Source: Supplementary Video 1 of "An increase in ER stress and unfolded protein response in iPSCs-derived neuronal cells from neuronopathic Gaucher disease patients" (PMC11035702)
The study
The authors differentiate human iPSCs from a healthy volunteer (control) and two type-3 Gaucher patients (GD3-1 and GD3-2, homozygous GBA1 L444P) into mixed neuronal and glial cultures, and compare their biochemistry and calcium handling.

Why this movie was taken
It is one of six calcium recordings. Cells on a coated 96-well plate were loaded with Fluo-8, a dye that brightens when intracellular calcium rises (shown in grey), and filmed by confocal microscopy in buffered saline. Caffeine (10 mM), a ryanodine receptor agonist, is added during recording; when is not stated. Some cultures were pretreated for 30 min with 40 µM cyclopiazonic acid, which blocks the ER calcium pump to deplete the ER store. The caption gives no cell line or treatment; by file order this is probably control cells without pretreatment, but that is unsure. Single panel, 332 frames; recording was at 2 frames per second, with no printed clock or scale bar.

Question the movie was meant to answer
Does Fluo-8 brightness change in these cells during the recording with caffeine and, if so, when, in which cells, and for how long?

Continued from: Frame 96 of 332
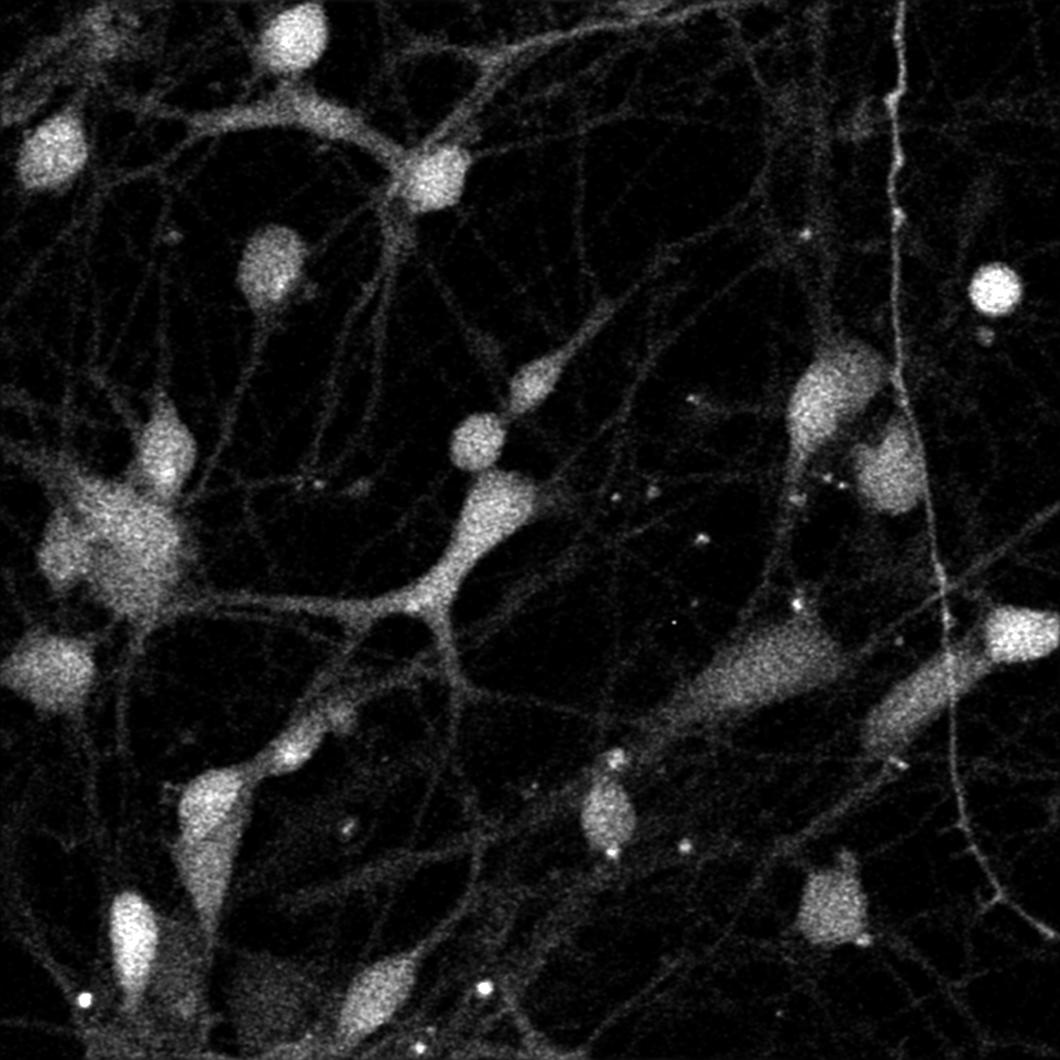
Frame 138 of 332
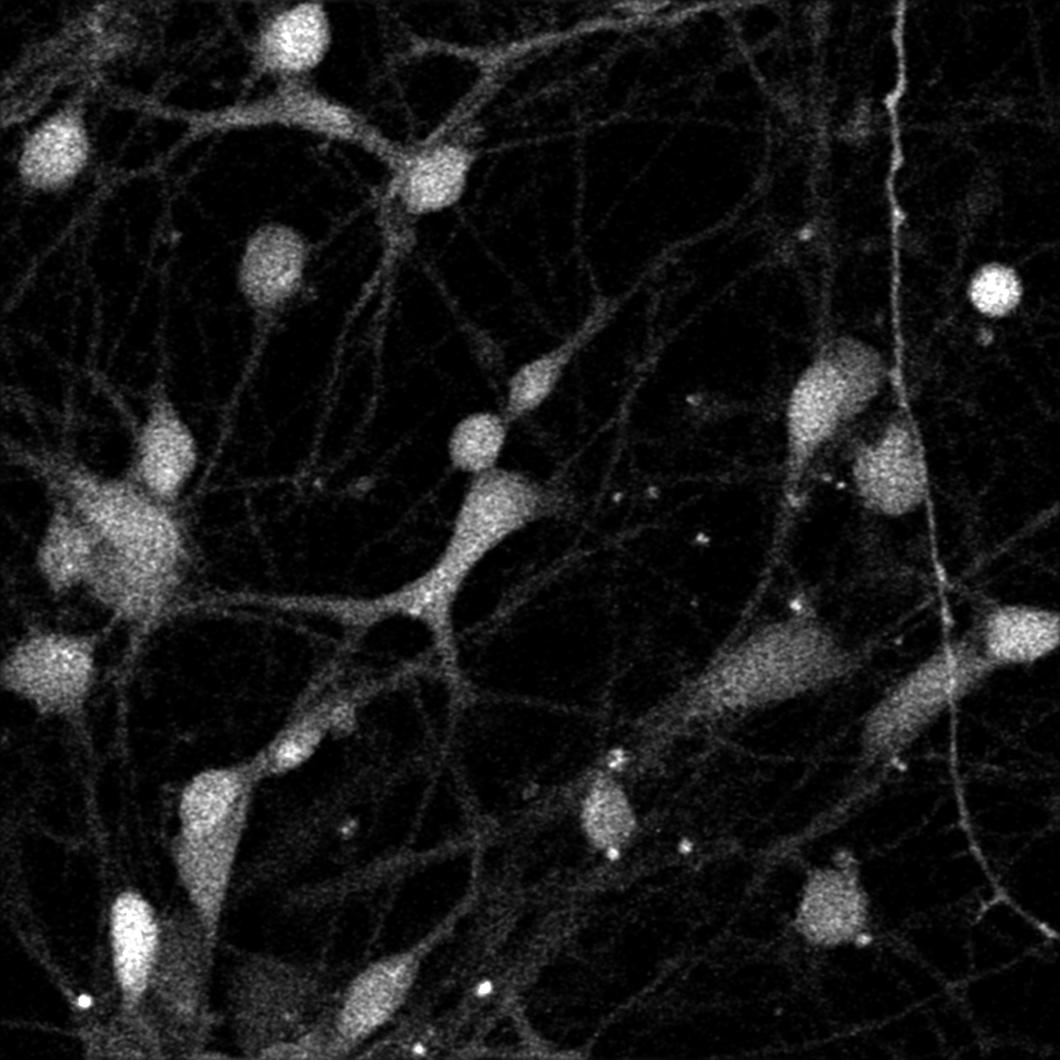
The spindle-shaped cell makes a second calcium rise in this interval. It first keeps clearing calcium until about 57 s, then climbs back toward the detector's ceiling within roughly four seconds, and is already easing down again by 69 s. Thin processes leaving its soma brighten with it, and so does a thin process along the lower edge, while the soma's neighbours do not, so this is calcium rather than focus. A quick upstroke after a slow fall could be recurrent firing with calcium entry, or a store that SERCA has partly refilled releasing again; in fish retinal horizontal cells, caffeine held in the bath evokes repeated releases about 25 s apart (PMC4053414).

The other cells keep to their own course. The soma at the field edge continues to dim, as expected if clearance still outpaces supply, and the branched cell goes on losing signal below its starting level. The small changes in other somata are no larger than slow drift.

The two early responders began together but now differ, so each cell's own stores, channels and pumps seem to shape what follows the common start.

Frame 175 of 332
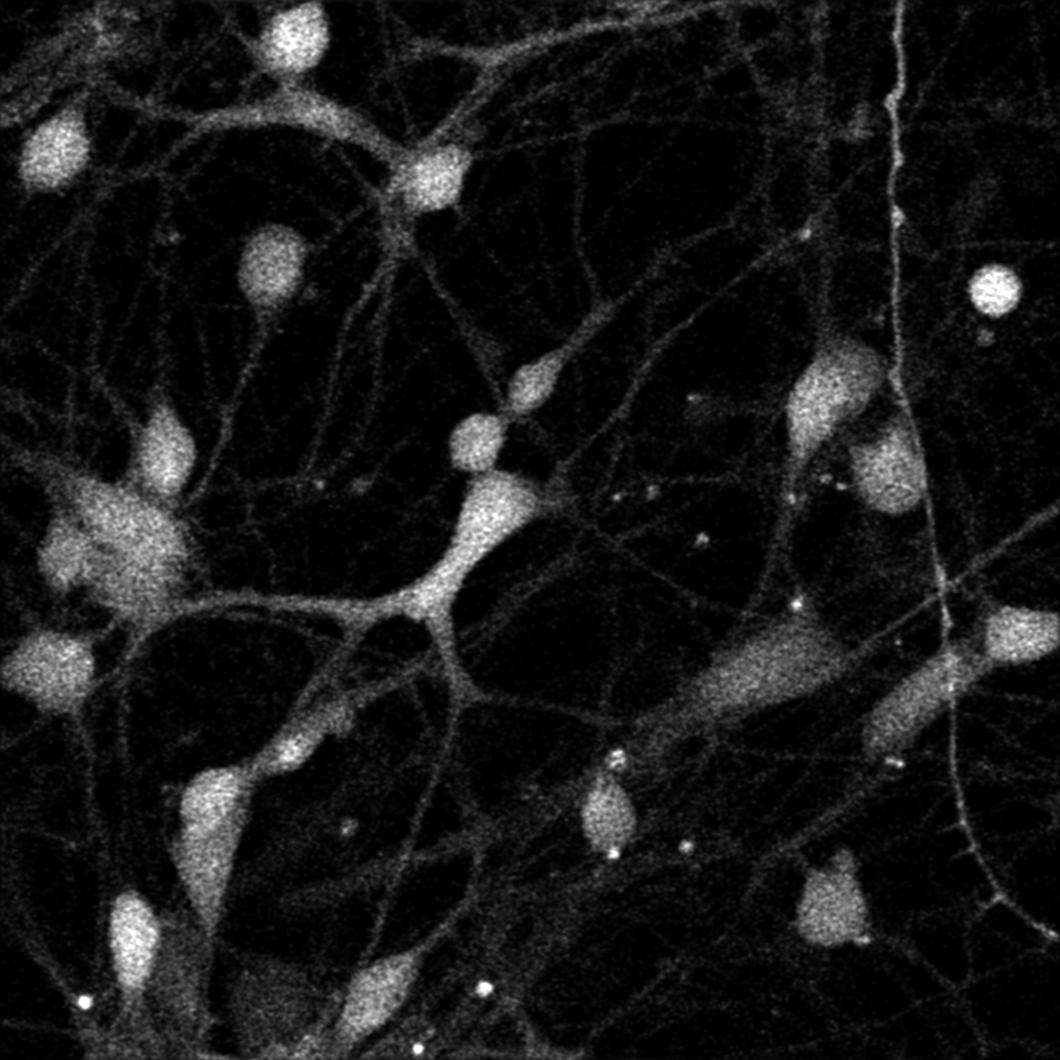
The branched cell near the centre starts to raise its calcium in the last three seconds, from about 84 s. Its Fluo-8 level falls slightly through most of this interval, then its soma gains about a third and its processes brighten with it along their whole visible length, revealing an arbor that spreads across much of the field. Neurites that are not part of this arbor mostly keep their level, so focus does not explain it. A rise shared by soma and processes within a second or two would fit firing with voltage-gated entry throughout the arbor, possibly amplified by store release.

The long process crossing the beaded neurite also brightens for a second time, within about a second of the branched cell. It brightened earlier without that cell, so it probably belongs to another neuron; the two may share synaptic input, but one coincidence cannot show it.

The spindle-shaped soma lowers its calcium again after its second rise, and the soma at the field edge dims further. Clearance is winning in both. The pear-shaped cell and most other somata stay near their level, so this is activity of a few cells rather than a network burst.

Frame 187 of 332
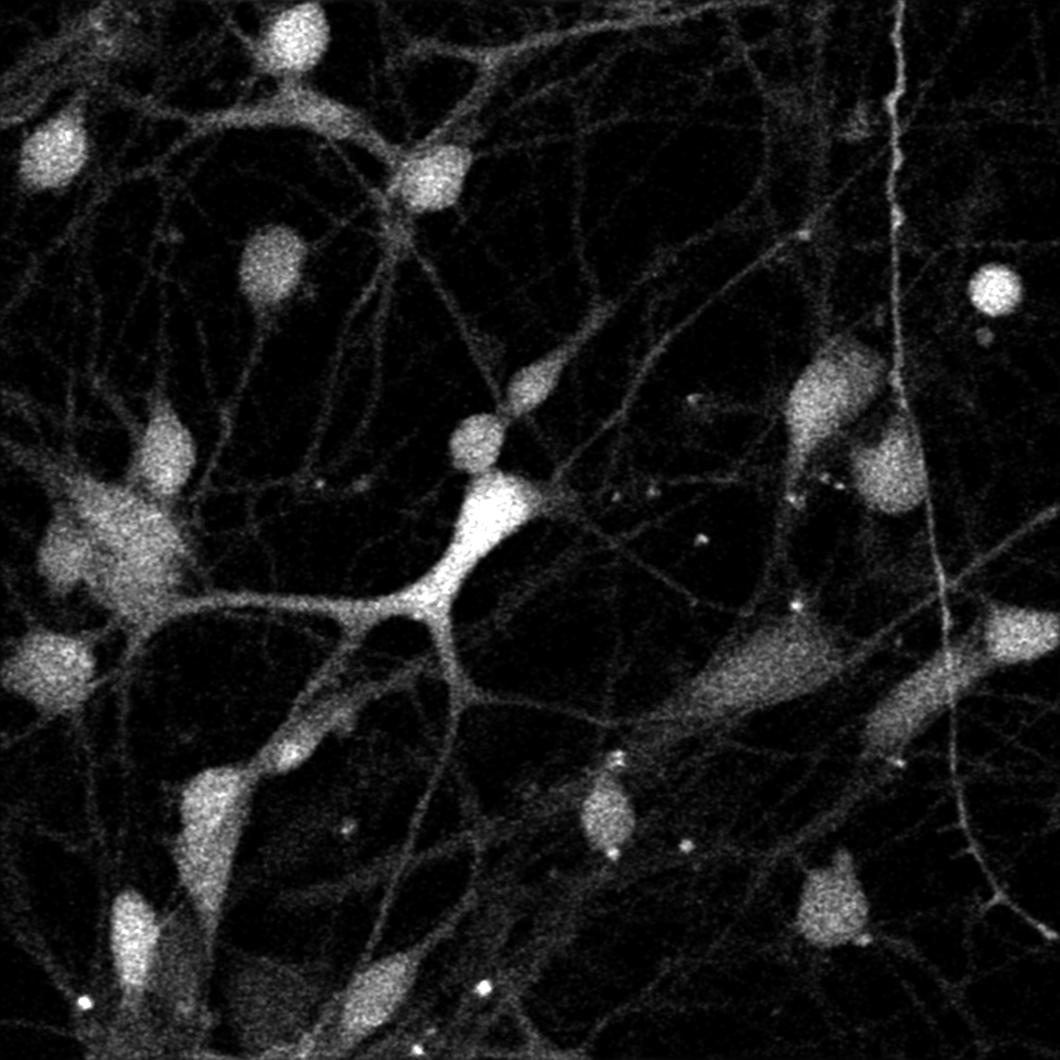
The branched cell now strongly raises its cytosolic calcium throughout its arbor. Over these six seconds its Fluo-8 signal climbs steadily until most of the soma nears saturation by about 93 s, and its processes brighten along their length out to fine branches far from the soma. The fine processes are at their brightest by the end of the interval while the soma is still climbing slightly. Focus cannot explain this, because the small round cell touching it, the pear-shaped cell and the large cell keep their levels.

A ramp over seconds is too slow for one action potential. It could come from repeated firing, with each spike's calcium entry adding to the last, or from store release that keeps outpacing clearance. No front is resolved between soma and processes, so the site of origin stays open; a rise shared across so wide an arbor fits firing well.

The long process crossing the beaded neurite stays raised as well. The contacting cell's silence gives no sign of calcium spreading to it. This rise comes well over a minute after the jolt and in very few cells, so it looks more like activity of the cell's own, although caffeine still in the bath could have made it more excitable.

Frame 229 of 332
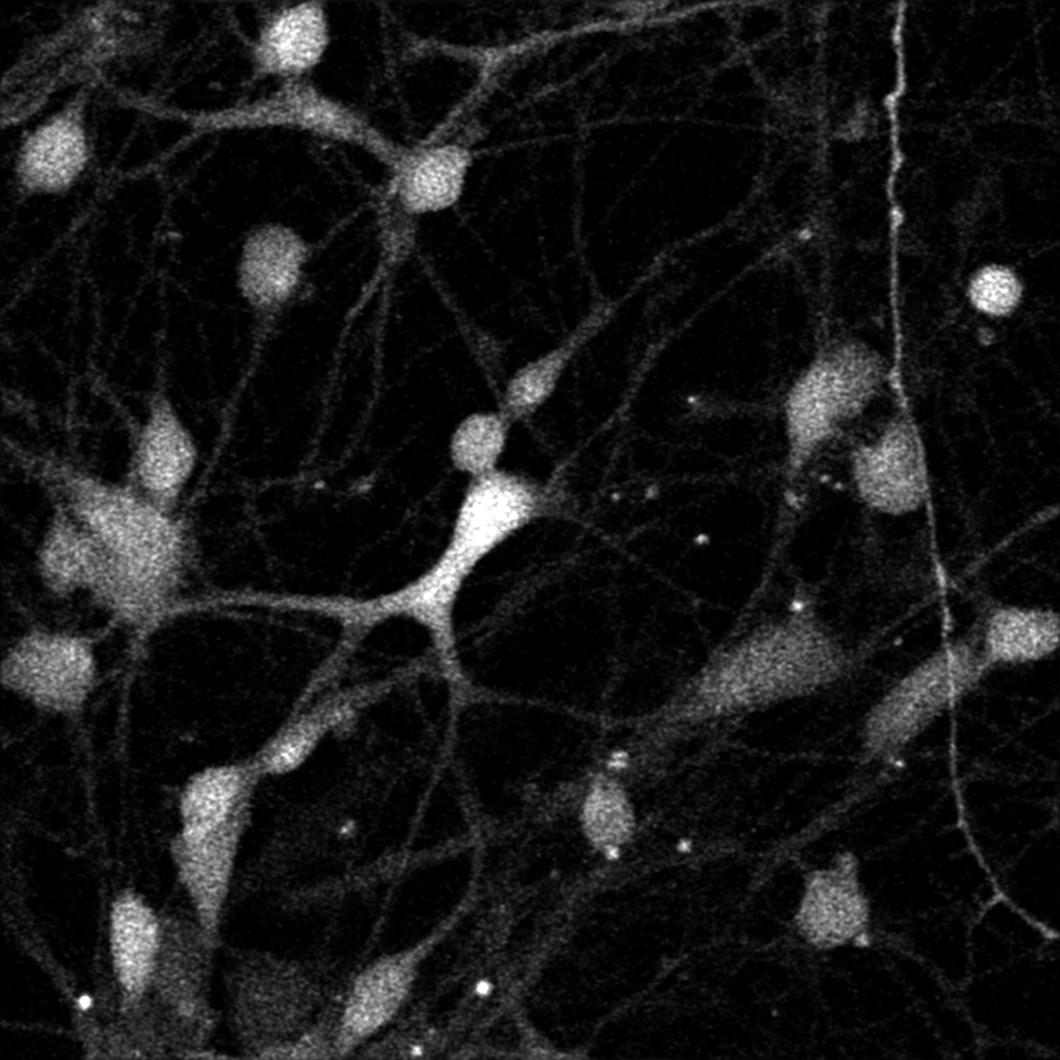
The branched cell passes the top of its calcium rise and begins a slow, partial recovery. Its soma and main trunk are brightest at about 99 s and then fade gradually. By about 114 s its branch point and main processes are dimmer and shading has returned at the soma's edges, while the soma's core stays near saturation, so its true peak and early decline may be hidden. Clearance now exceeds supply, but a rise of seconds followed by more than 20 seconds of elevation implies that firing, entry or store release has continued.

The fine processes recover first: by 114 s they have lost about half of their gain, the trunk about a third and the soma little. Their high surface-to-volume ratio could speed extrusion, though they also reveal a fall sooner because they are not saturated.

The small round cell touching it still does not respond, the spindle-shaped soma keeps dimming, and the soma at the field edge has returned to about its starting level. The isolated round cell and a few other somata step down slightly near 109 s, probably an optical change. No other cell joins the branched cell's rise, which favours its own activity over a response shared by the network.

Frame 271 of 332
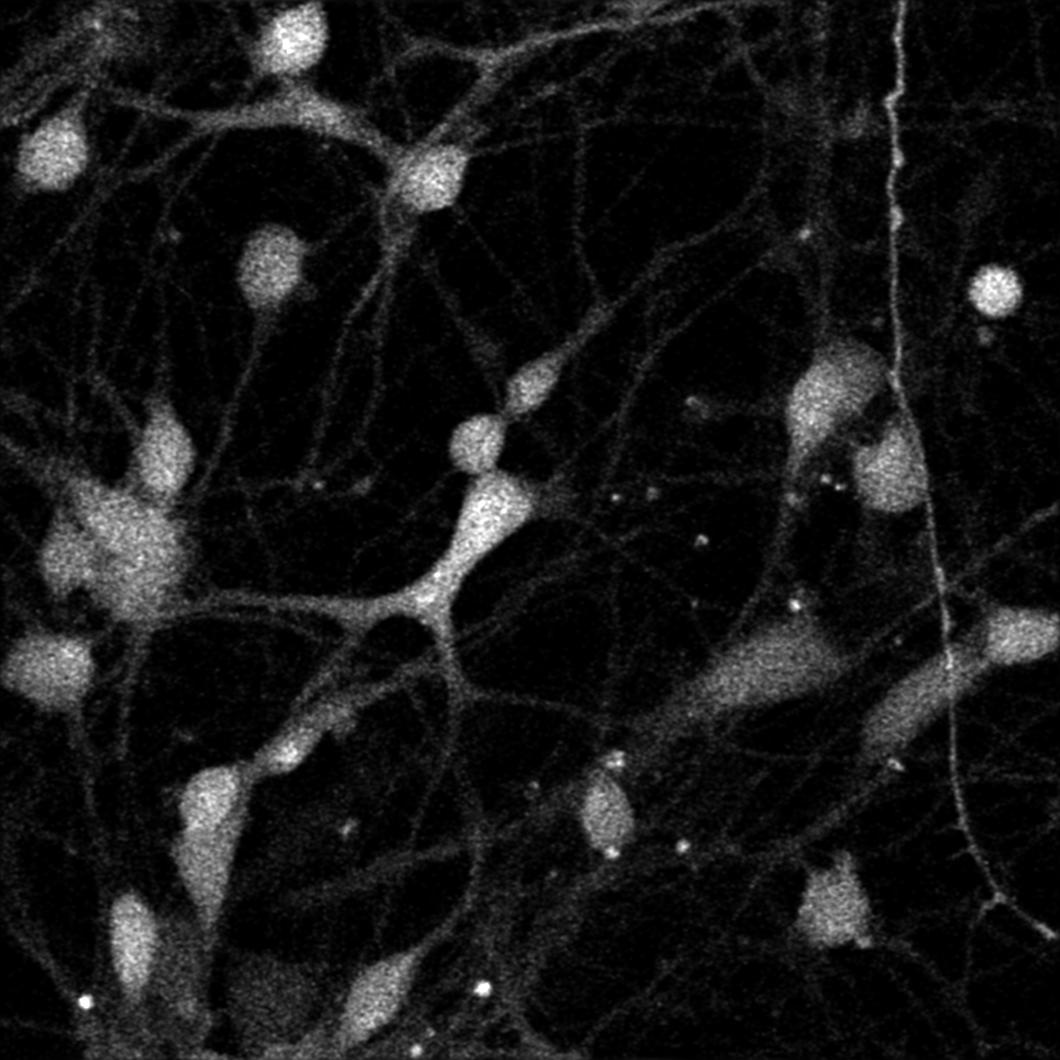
The branched cell continues to clear its calcium, and its soma now recovers visibly along with its processes. Over these 21 seconds the Fluo-8 signal falls smoothly: the soma's core comes out of saturation, and the trunk and branch point dim with it, with no renewed rise. Nearby somata, including the small round cell touching it, nearly hold their levels, so bleaching or focus loss is unlikely to explain the fall.

The soma still keeps almost half of its gain at about 135 s, against about a fifth in the fine processes, so recovery remains partial. A decline this slow suggests that pumps and exchangers are working against lingering entry or store release. Mitochondria could also be returning calcium they took up at the peak, as happens in other neurons after large loads, but Fluo-8 cannot distinguish these.

The spindle-shaped soma dims a little further, to well below its starting level, while the soma at the field edge stays near its own. No new cell joins, and no front travels along the neurites. The network is quiet apart from this one recovering cell.

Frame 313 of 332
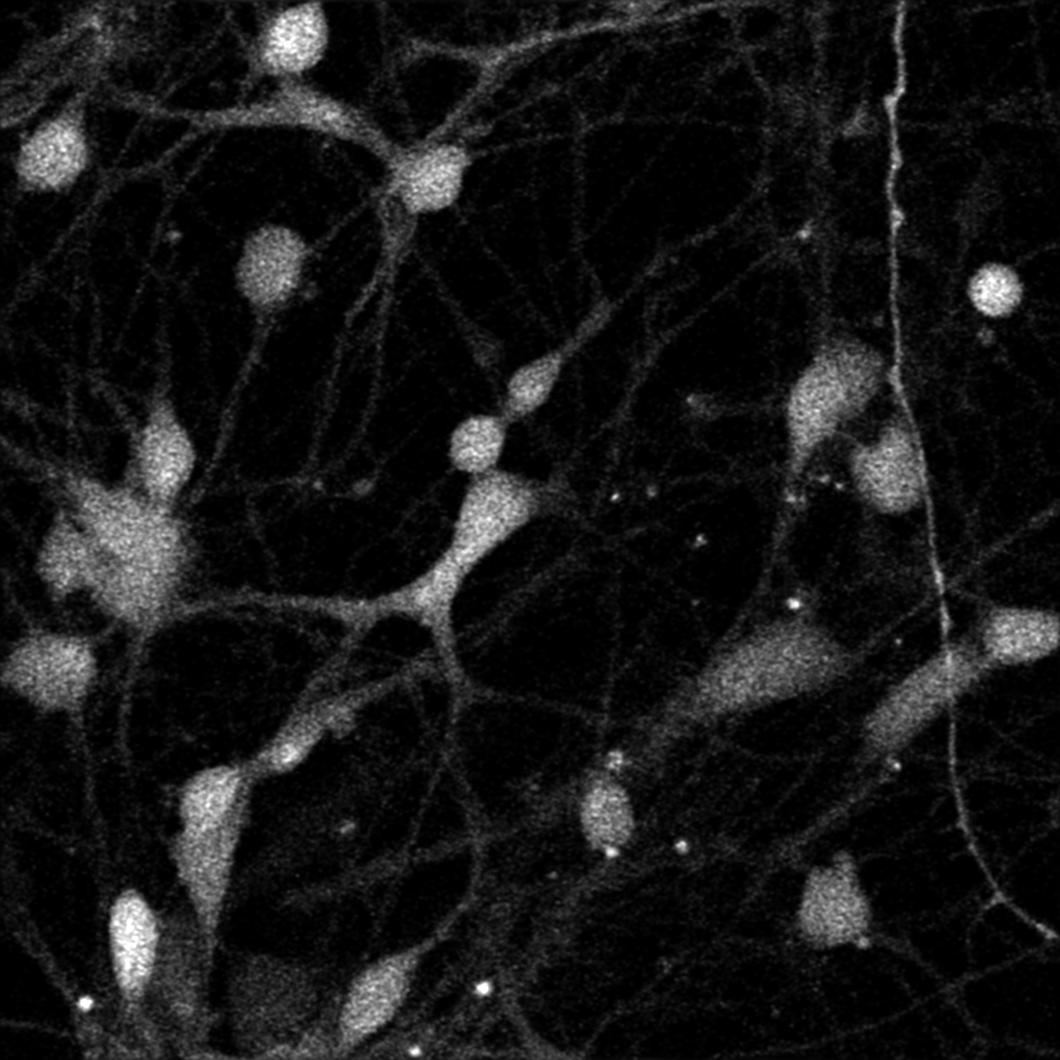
The spindle-shaped soma near the lower edge raises its calcium again, its third rise of the recording. It changes little until about 143 s, then climbs steeply, gaining about 40% within four to five seconds, tops out near 150 s just below the detector's ceiling, and slips back slightly by 156 s. It had fallen well below its starting level beforehand, so this is a new episode rather than one continuous elevation. A thin process along the lower edge brightens with it again, as it did at the second rise, so it may be this cell's own neurite or belong to a partner. Recurrent firing with calcium entry, or stores refilled by SERCA and released again, could produce such repeats, and Fluo-8 cannot separate the two. Neighbouring somata do not brighten with it, so a focus change is unlikely to be the cause.

The branched cell keeps clearing calcium, with most of the gain in soma, trunk and branch point now gone. One cell rising as another falls shows that these late events run on each cell's own schedule. The other somata hold their levels, and there is no network burst, though caffeine remaining in the bath could still promote single-cell episodes.

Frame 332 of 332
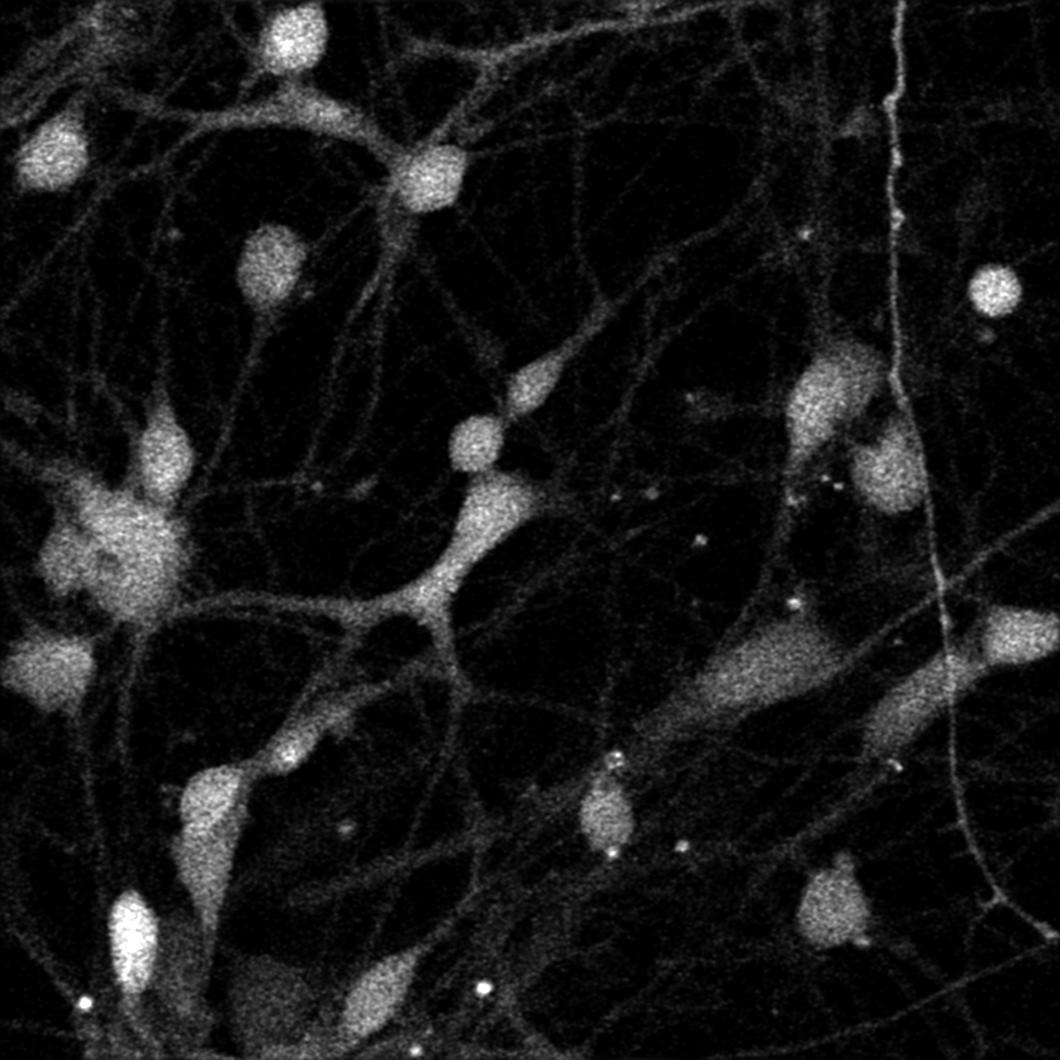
The spindle-shaped soma and the long process crossing the beaded neurite both raise their calcium in these last 9.5 seconds. The spindle-shaped soma first slips a little further, then climbs back to near saturation, so its last rise is still under way when the recording stops. The long process brightens by about half within roughly three seconds near 158 s, again along its whole length at once, making its third such event. Neighbouring neurites do not follow, so focus does not explain it. The large cell also gains about 6-10% from about the same moment, and a dim cell near the lower edge gains slightly; a dark spot inside the large cell leaves a focal contribution possible there, but other somata stay level. The branched cell ends below its starting brightness, its recovery nearly complete.

Over about 166 seconds, then, the network answered in two ways. Just after a jolt at about 7-8 s, probably the addition of caffeine, two somata rose strongly together and most others brightened slightly and briefly. Later, single cells and processes rose on their own schedules, some of them repeatedly. The early timing fits ryanodine receptor release, but without a vehicle control the movie cannot separate this from the disturbance itself, nor weak release from partly depleted stores.

